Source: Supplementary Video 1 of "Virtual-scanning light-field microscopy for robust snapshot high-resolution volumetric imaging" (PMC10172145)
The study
The authors develop virtual-scanning light-field microscopy (VsLFM). A neural network processes the angular views from one snapshot light-field image before the 3D volume is computed. They compare it with traditional light-field microscopy (LFM) and with scanning LFM (sLFM), which physically shifts the image and serves as the reference.

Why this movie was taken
It compares the methods on living cultured L929 cells (mouse fibroblast line) filmed over a long time at 37 °C and 5% CO2. The stable lines express TSPAN4-mCherry (membrane, magenta) and TOM20-GFP (mitochondria, cyan). The movie has parts introduced by title cards; the first reads "Part I Structural comparison on L929 cells". The last frame shows boxed 3D views of the same region, LFM left and VsLFM right, magenta only, with white arrowheads whose targets are not named, 10 µm scale bars, play speed ×660 and T = 7971 sec. Layout, colours and play speed in other parts may differ. The interval between volumes is not known. No drug treatment is mentioned.

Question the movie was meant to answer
How do the labelled structures look with each method, and what do the membrane and mitochondria do over time?

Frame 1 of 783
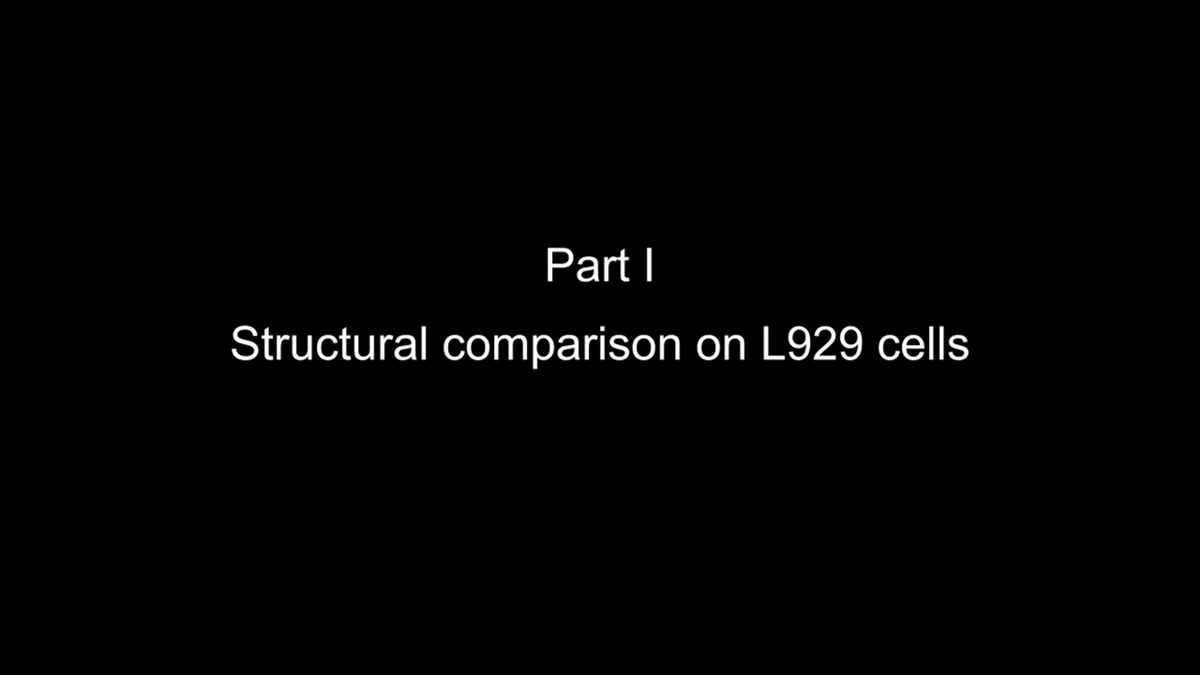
L929 cells are mouse fibroblasts that stick to the substrate and crawl: actin polymerisation pushes the front edge out, while myosin contraction and release of adhesions bring the rear forward. In this and other migrating cell types, the retreating rear is known to leave thin membrane tethers, called retraction fibres, on which vesicle-like migrasomes can swell. TSPAN4, a four-pass tetraspanin, sits in the plasma membrane and some internal vesicles and gathers in migrasomes, where tetraspanin- and cholesterol-rich domains are thought to stiffen the membrane and help it bulge. TSPAN4-mCherry should therefore report both cell outline and these fine trailing structures, though overexpressing TSPAN4 can itself promote migrasomes. TOM20 is a protein-import receptor of the mitochondrial outer membrane, so TOM20-GFP outlines a network that motors move along microtubules and that fission and fusion remodel.

The experiment asks whether VsLFM can resolve these thin, moving structures in 3D in living cells, over hours and without a reported drug challenge. Fibres and mitochondria are narrow enough that blur could merge neighbours and mimic fusion or loss.

The cells' state cannot yet be judged: this frame is only the Part I title card, so their shape, migration and mitochondrial organisation remain unknown.

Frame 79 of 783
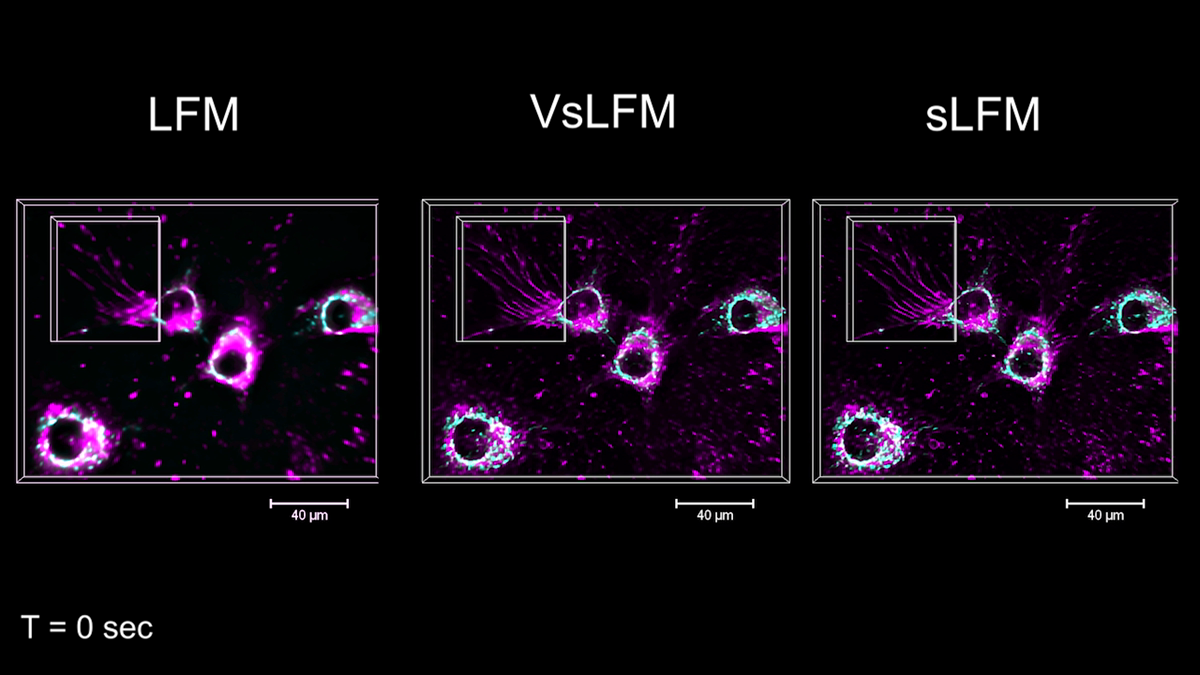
At the start of the recording, these fibroblasts keep most of their organelles packed around the nucleus. TOM20-labelled mitochondria ring a dark, unlabelled nucleus in each of the four cells, with a few extending into the periphery. Microtubules converging near the nucleus probably maintain this arrangement. TSPAN4 is also concentrated there, probably in endosomes and lysosomes, so overlap with TOM20 need not mean TSPAN4 is in mitochondria.

One cell bears a fan of TSPAN4-rich fibres, roughly 50 µm long, converging on one side of its body. They are probably retraction fibres, left as a broad adherent edge was pulled in, but a still image cannot exclude protrusions. TSPAN4-positive spots scattered between cells could be migrasomes, shed membrane, or vesicles in thin, dim lamellae.

VsLFM and sLFM separate fibres and mitochondria that LFM merges, so LFM's nearly continuous mitochondrial rings are not evidence of fusion. The clock remains at T = 0, so no dynamics can yet be inferred.

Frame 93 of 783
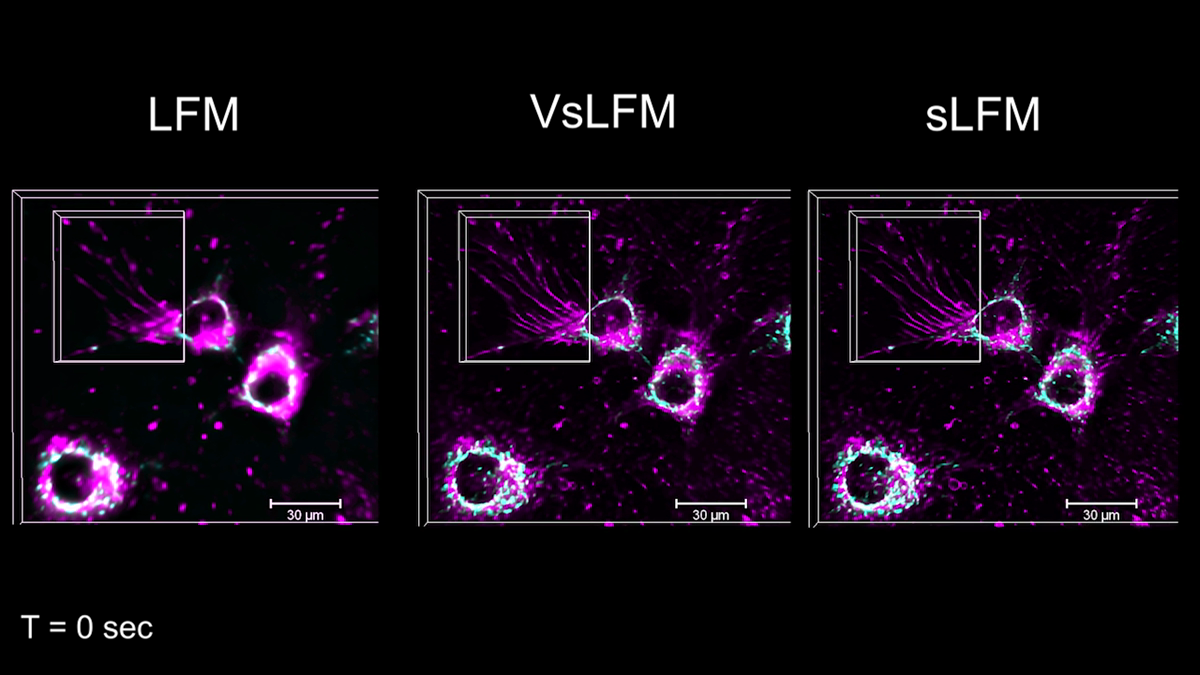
The cells have not moved or changed: the clock still reads T = 0 and the view only magnifies the same volume, so the apparent growth of cells and fibres, and the fourth cell's shift out of view, are not biological.

The closer view does sharpen one question about the fan-bearing cell. A small TOM20-positive body lies with TSPAN4 signal along the lowest process of the fan, more than 30 µm from the perinuclear mitochondria. It could be a mitochondrion carried by motors into a thin extension still joined to the cell, or one left behind as the edge withdrew. In other work, L929 cells have been shown to expel damaged mitochondria in migrasomes (mitocytosis), but one still image cannot show expulsion, and spectral overlap or chance alignment remains possible. Whether this body moves back to the cell or stays with the fibre once time runs would help separate these.

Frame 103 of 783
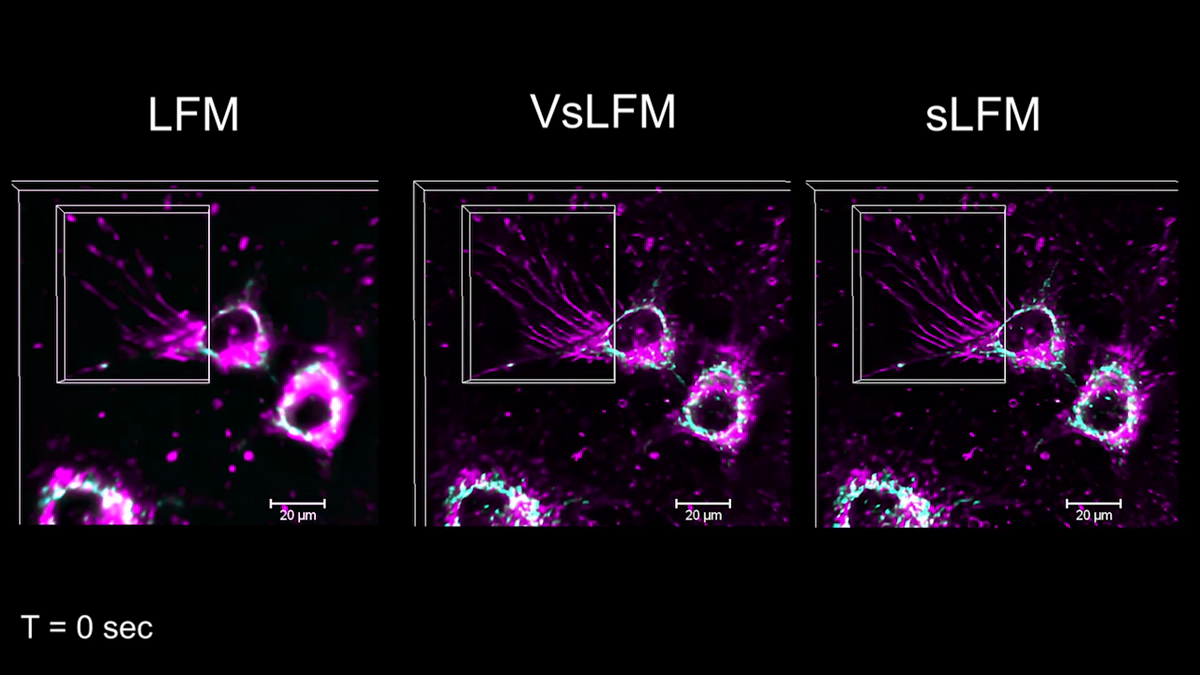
The cells still show no activity: the clock remains at T = 0 and the same volume is being enlarged, so the lower cell leaving the view is not migration.

The closer view shows mitochondria reaching out beneath the fan. TOM20 nearly encircles the fan-bearing cell's nucleus, and from the nuclear side at the fan's root a broken row of short TOM20 pieces runs out along the lowest process. VsLFM and sLFM separate the pieces, while LFM shows a faint smear. The row fades about 10 µm short of the distant TOM20-positive body, so that body is probably the outermost of several mitochondria carried by motors into a tapering extension. The remaining gap does not exclude one that has already been cut off.

LFM shows several fibres as broken, beaded segments that VsLFM and sLFM resolve as longer threads, so beading in LFM alone is weak evidence for migrasomes. The longest fibres span about 55 µm.

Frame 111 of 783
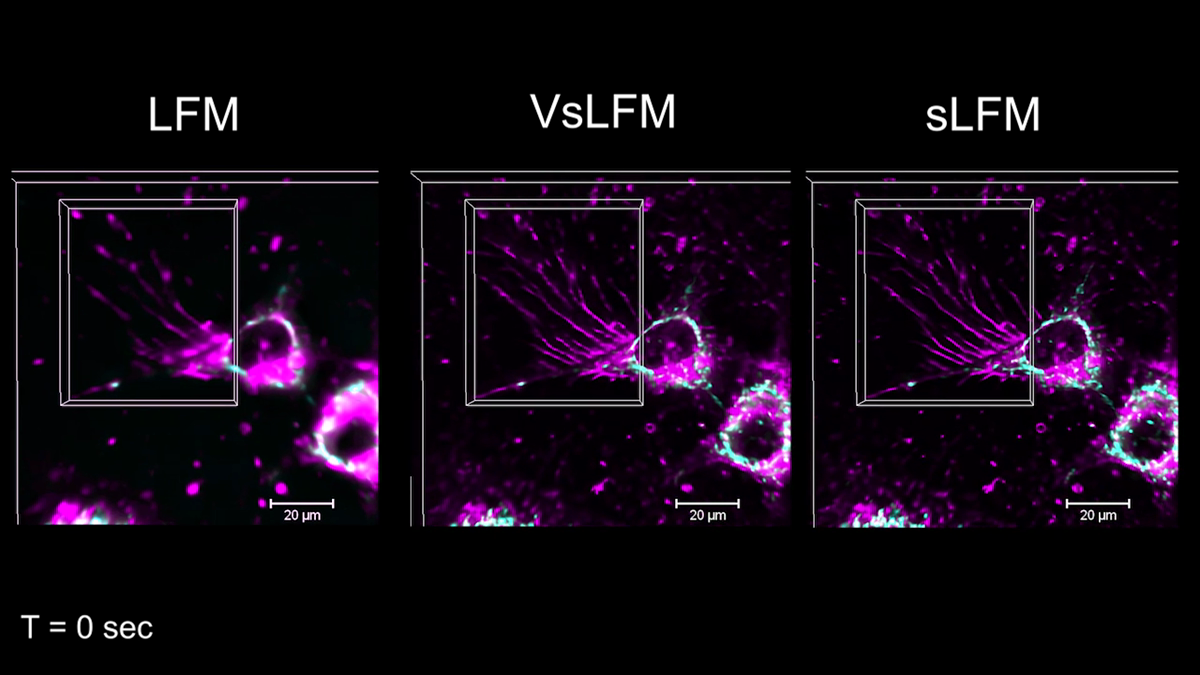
The cells still show no activity: T = 0 holds, and the fan, organelles and neighbours only enlarge together, so the neighbours' loss from view is not migration.

The closer view shows that the fan-bearing cell's mitochondria do not favour the fan side alone. Besides the near-complete ring around the nucleus and the row along the lowest process, faint TOM20 signal also extends away from the fan, as a wisp from the far side of the nucleus and as a short strand toward the adjacent cell. Mitochondria therefore probably spread along microtubules into thin cytoplasm on several sides. The strand does not show that the two cells are joined.

Between cells, VsLFM and sLFM resolve at least one TSPAN4 spot as a ring about 3 µm wide where LFM shows a dim blob. A labelled membrane around an unlabelled interior would fit a migrasome or another large vesicle, but no fibre visibly ties it to a cell.

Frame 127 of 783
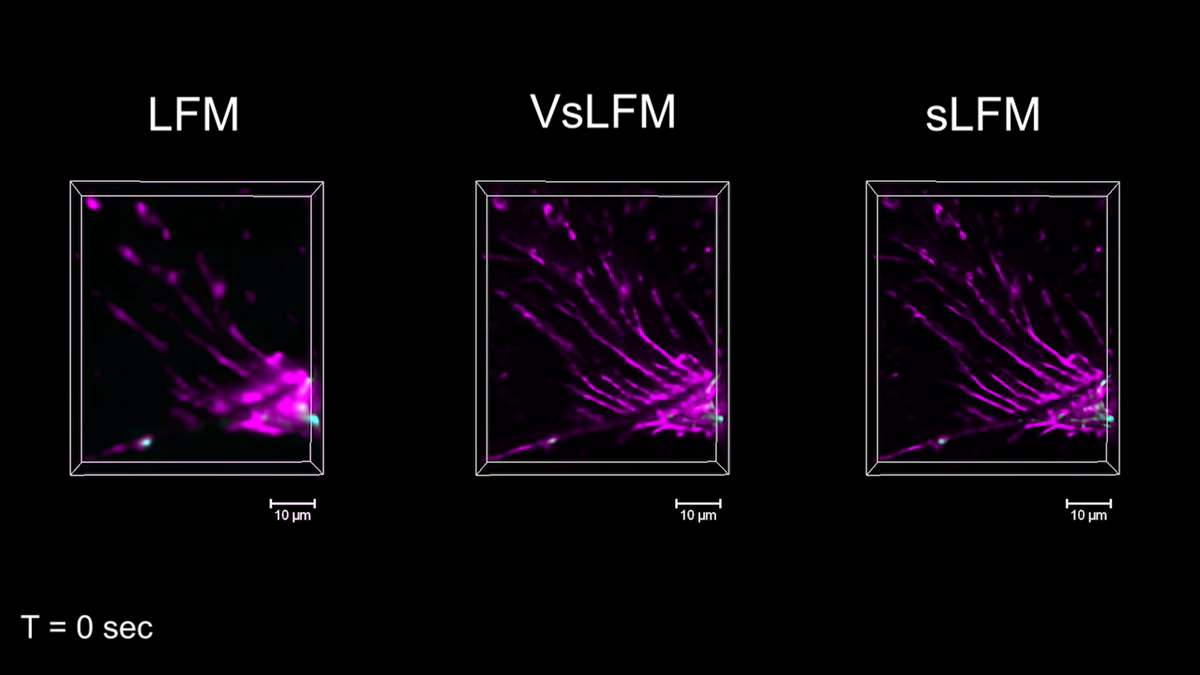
The fibroblast is still unchanged: the clock reads T = 0, and its body and neighbours vanish only because the volume has been cropped to the fan.

Seen alone in VsLFM and sLFM, the fibres do not all meet at one point. Many appear to join successively along a tapering process that runs out to the TOM20-positive body, with shorter fibres on its other side near the root. This would fit a broad edge that narrowed into a tail, leaving membrane tethers along its flanks. The process looks dim but nearly continuous in TSPAN4 where LFM shows a gap, and the row of TOM20 pieces follows it for most of the way, so the body probably lies on an extension still joined to the cell. The other fibres hold no clear TOM20 signal, as expected if mitochondria enter the tail but are too wide for thin tethers.

Some TSPAN4 swellings persist in VsLFM and sLFM at outer fibre ends and at an apparent fibre junction. Migrasomes are known to form at such tips and branch points (PMC9023195), but only growth over time would support that identity.

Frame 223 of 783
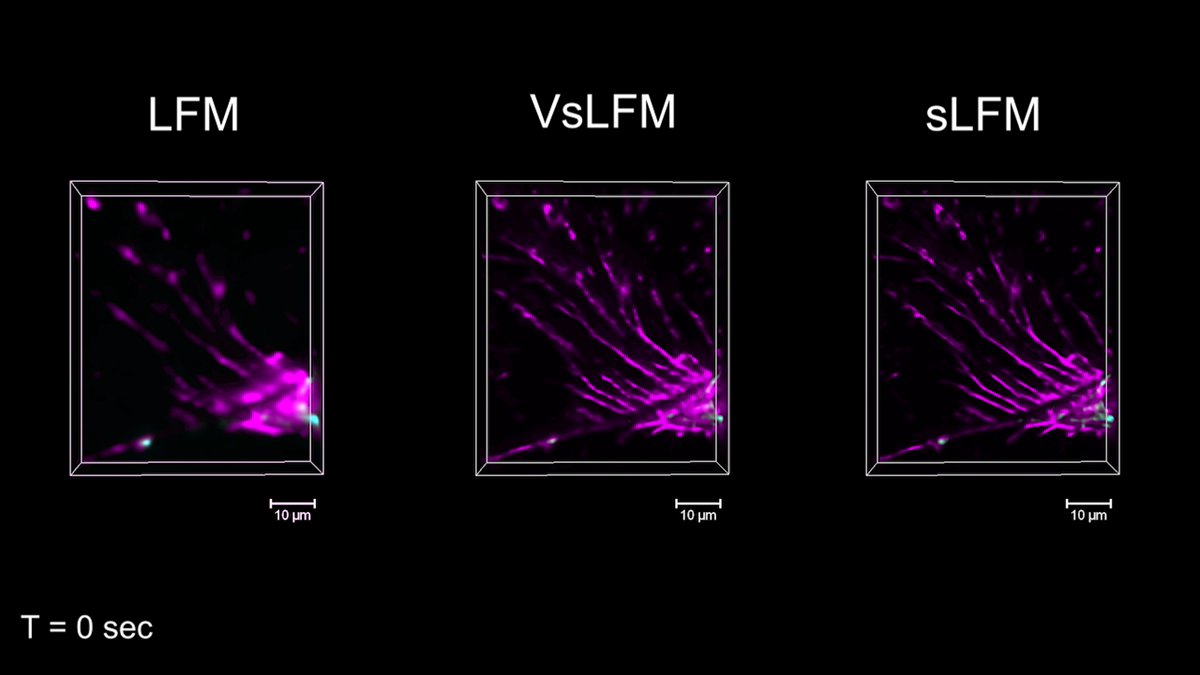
The fibroblast is still not doing anything we can time: the clock stays at T = 0, and the volume only tilts and returns, so the fibres' apparent narrowing and recovery are not contraction and relaxation.

The tilt does add some depth information. The fibres keep nearly the same arrangement as the viewing angle changes, so the fan probably lies as a shallow sheet. That would fit retraction fibres stuck to the substrate, although protrusions spreading along the same surface would also lie flat.

The TOM20-positive body stays on its TSPAN4-labelled process through the tilt, as does the swelling at the apparent fibre junction on its fibres. Chance overlap at different depths is therefore somewhat less likely for both. The tilt is modest and light-field depth resolution is limited, so this does not show that the mitochondrial signal is enclosed by the process, or that the swelling is a migrasome.

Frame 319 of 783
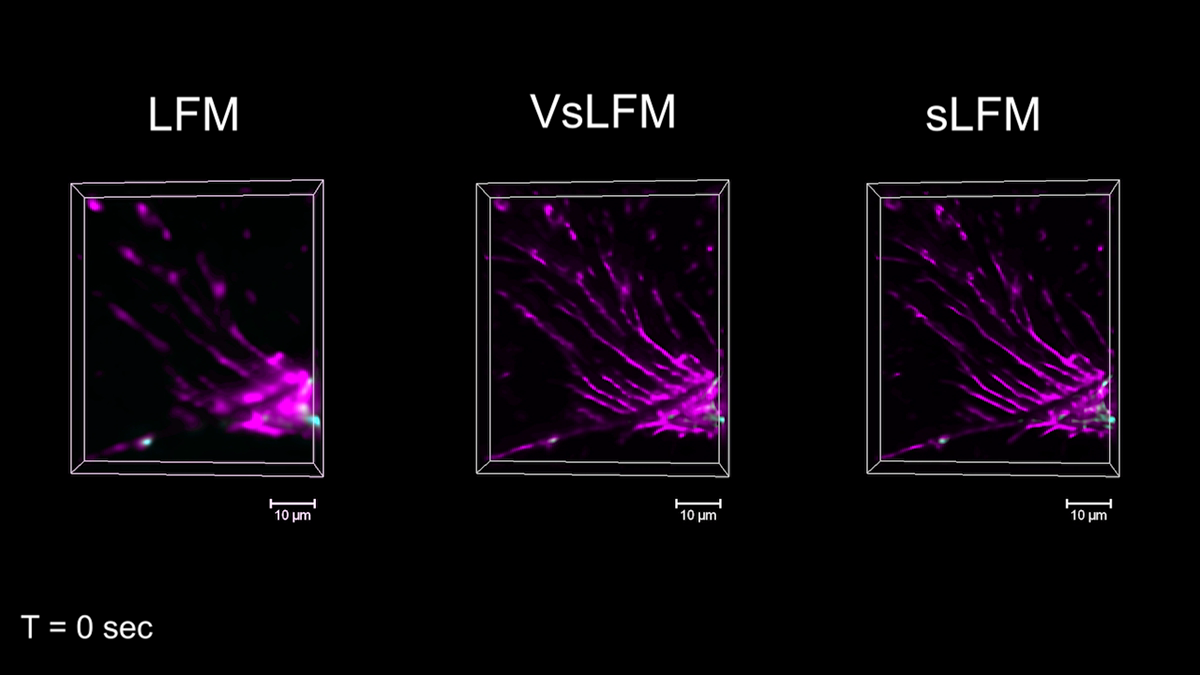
The fibroblast again shows no activity: the clock stays at T = 0 and the volume swings through another modest tilt and back, so neither marker reports growth, retraction or transport.

The rotation bears mainly on the TSPAN4 spots lying among the outer fibres with no visible link to them. They keep nearly the same spacing from the fibres as the view turns, so they probably lie close to the fan's depth rather than floating well above it. That would fit migrasomes or membrane fragments left on the substrate after their fibres broke or became too thin to detect. Vesicles inside a thin, dim lamella would lie at a similar depth, so this does not separate the two.

The TOM20-positive body again stays with its process, in line with my last note, but whether it is being carried, retained or left behind still needs running time.

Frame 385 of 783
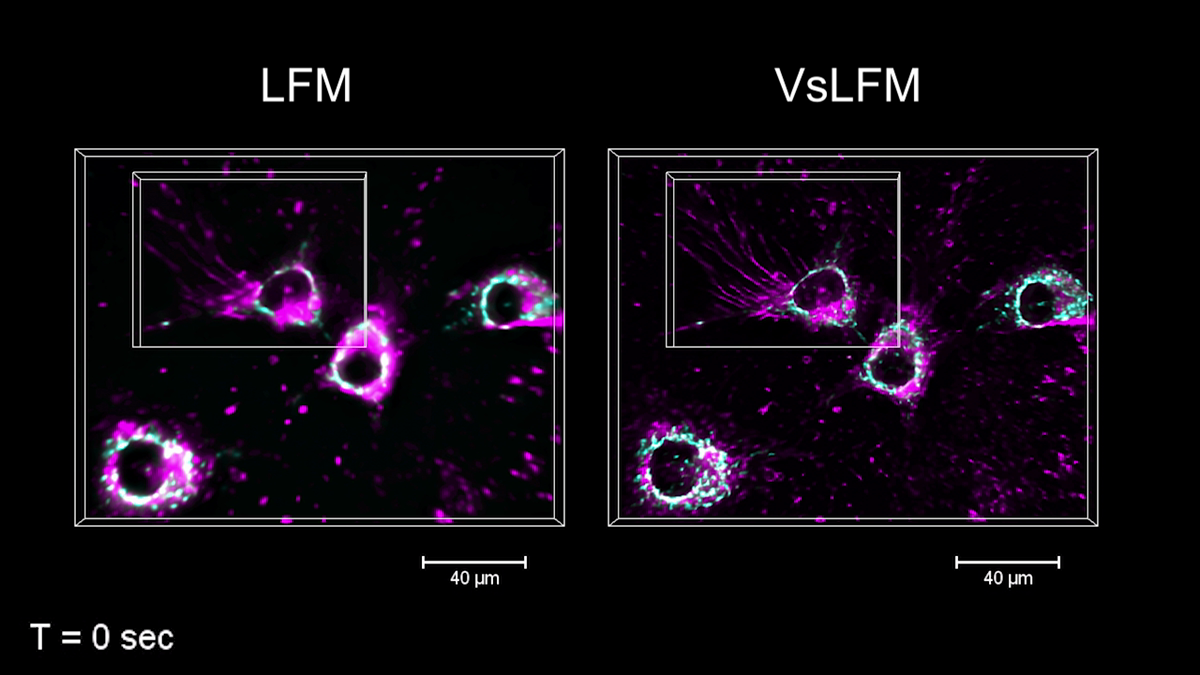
The fibroblasts have still not moved. The clock reads T = 0, and the cells, fan and mitochondrial rings match the opening view. What has changed is the question: Part II is introduced as membrane dynamics during migration, and the box now encloses the fan-bearing cell's body as well as its fibres. That framing favours retraction fibres but does not prove them. If it is right, the cell body should move away from the fan, roughly toward its close neighbour, while fibre tips stay anchored; protrusions would instead extend at their tips.

The full view also tempers my reading of the scattered TSPAN4 spots. In VsLFM, small spots and streaks are much denser around the neighbour and across the area toward the fourth cell than beside the fan's lower edge. Many could therefore be endosomes in thin, dim cytoplasm rather than migrasomes, although older migration trails remain possible. sLFM is not shown here, so subtle changes will lack that reference.

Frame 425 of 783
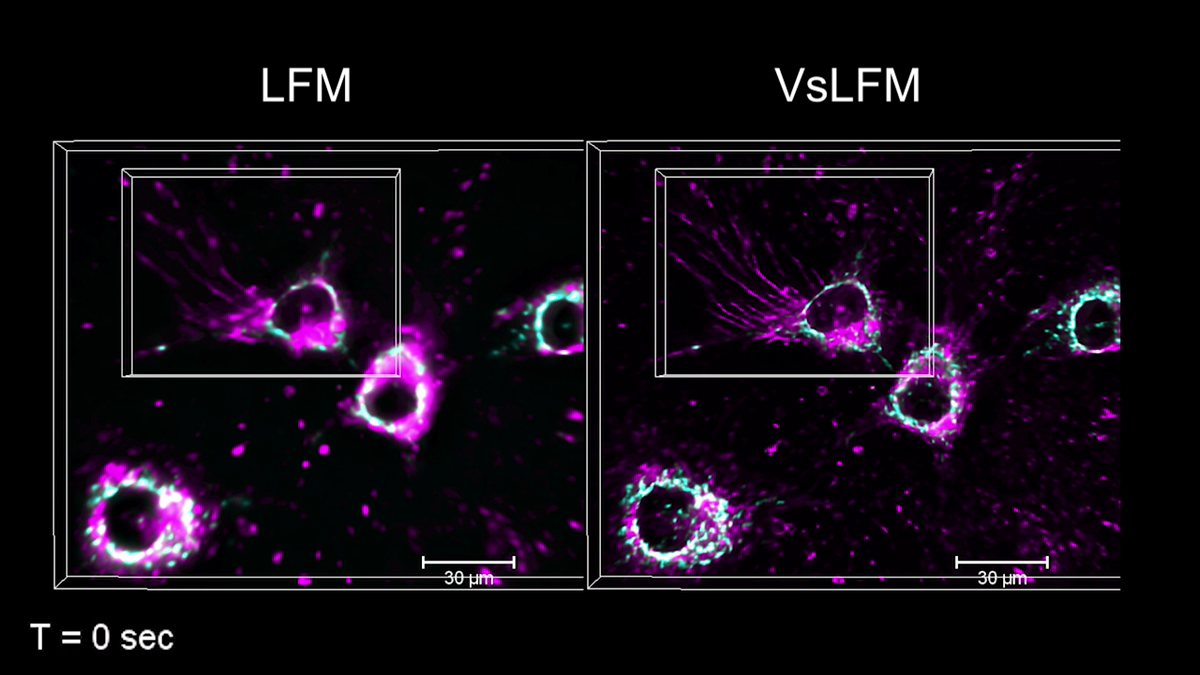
The fibroblasts have not moved: T = 0 holds, and the cells, fan and spots enlarge together, so the far cell's partial loss from view is not migration.

The closer view adds a possible clue to the fan-bearing cell's polarity. Its densest TSPAN4 signal sits beside the nucleus on the side toward the close neighbour, largely opposite the fan's root. This is probably a cluster of endosomes and lysosomes gathered by dynein near the centrosome. In many migrating fibroblasts the centrosome lies ahead of the nucleus, so this would fit a rear facing the fan, and retraction fibres. However, that arrangement varies with cell type and substrate, and no centrosome is labelled, so it remains a guess.

The isolated cell, by contrast, has no comparable fan, and VsLFM shows many short TOM20-positive pieces around its nucleus, more widely spread on one side. Its mitochondria may be fragmented, or only parts of a network may be resolved.

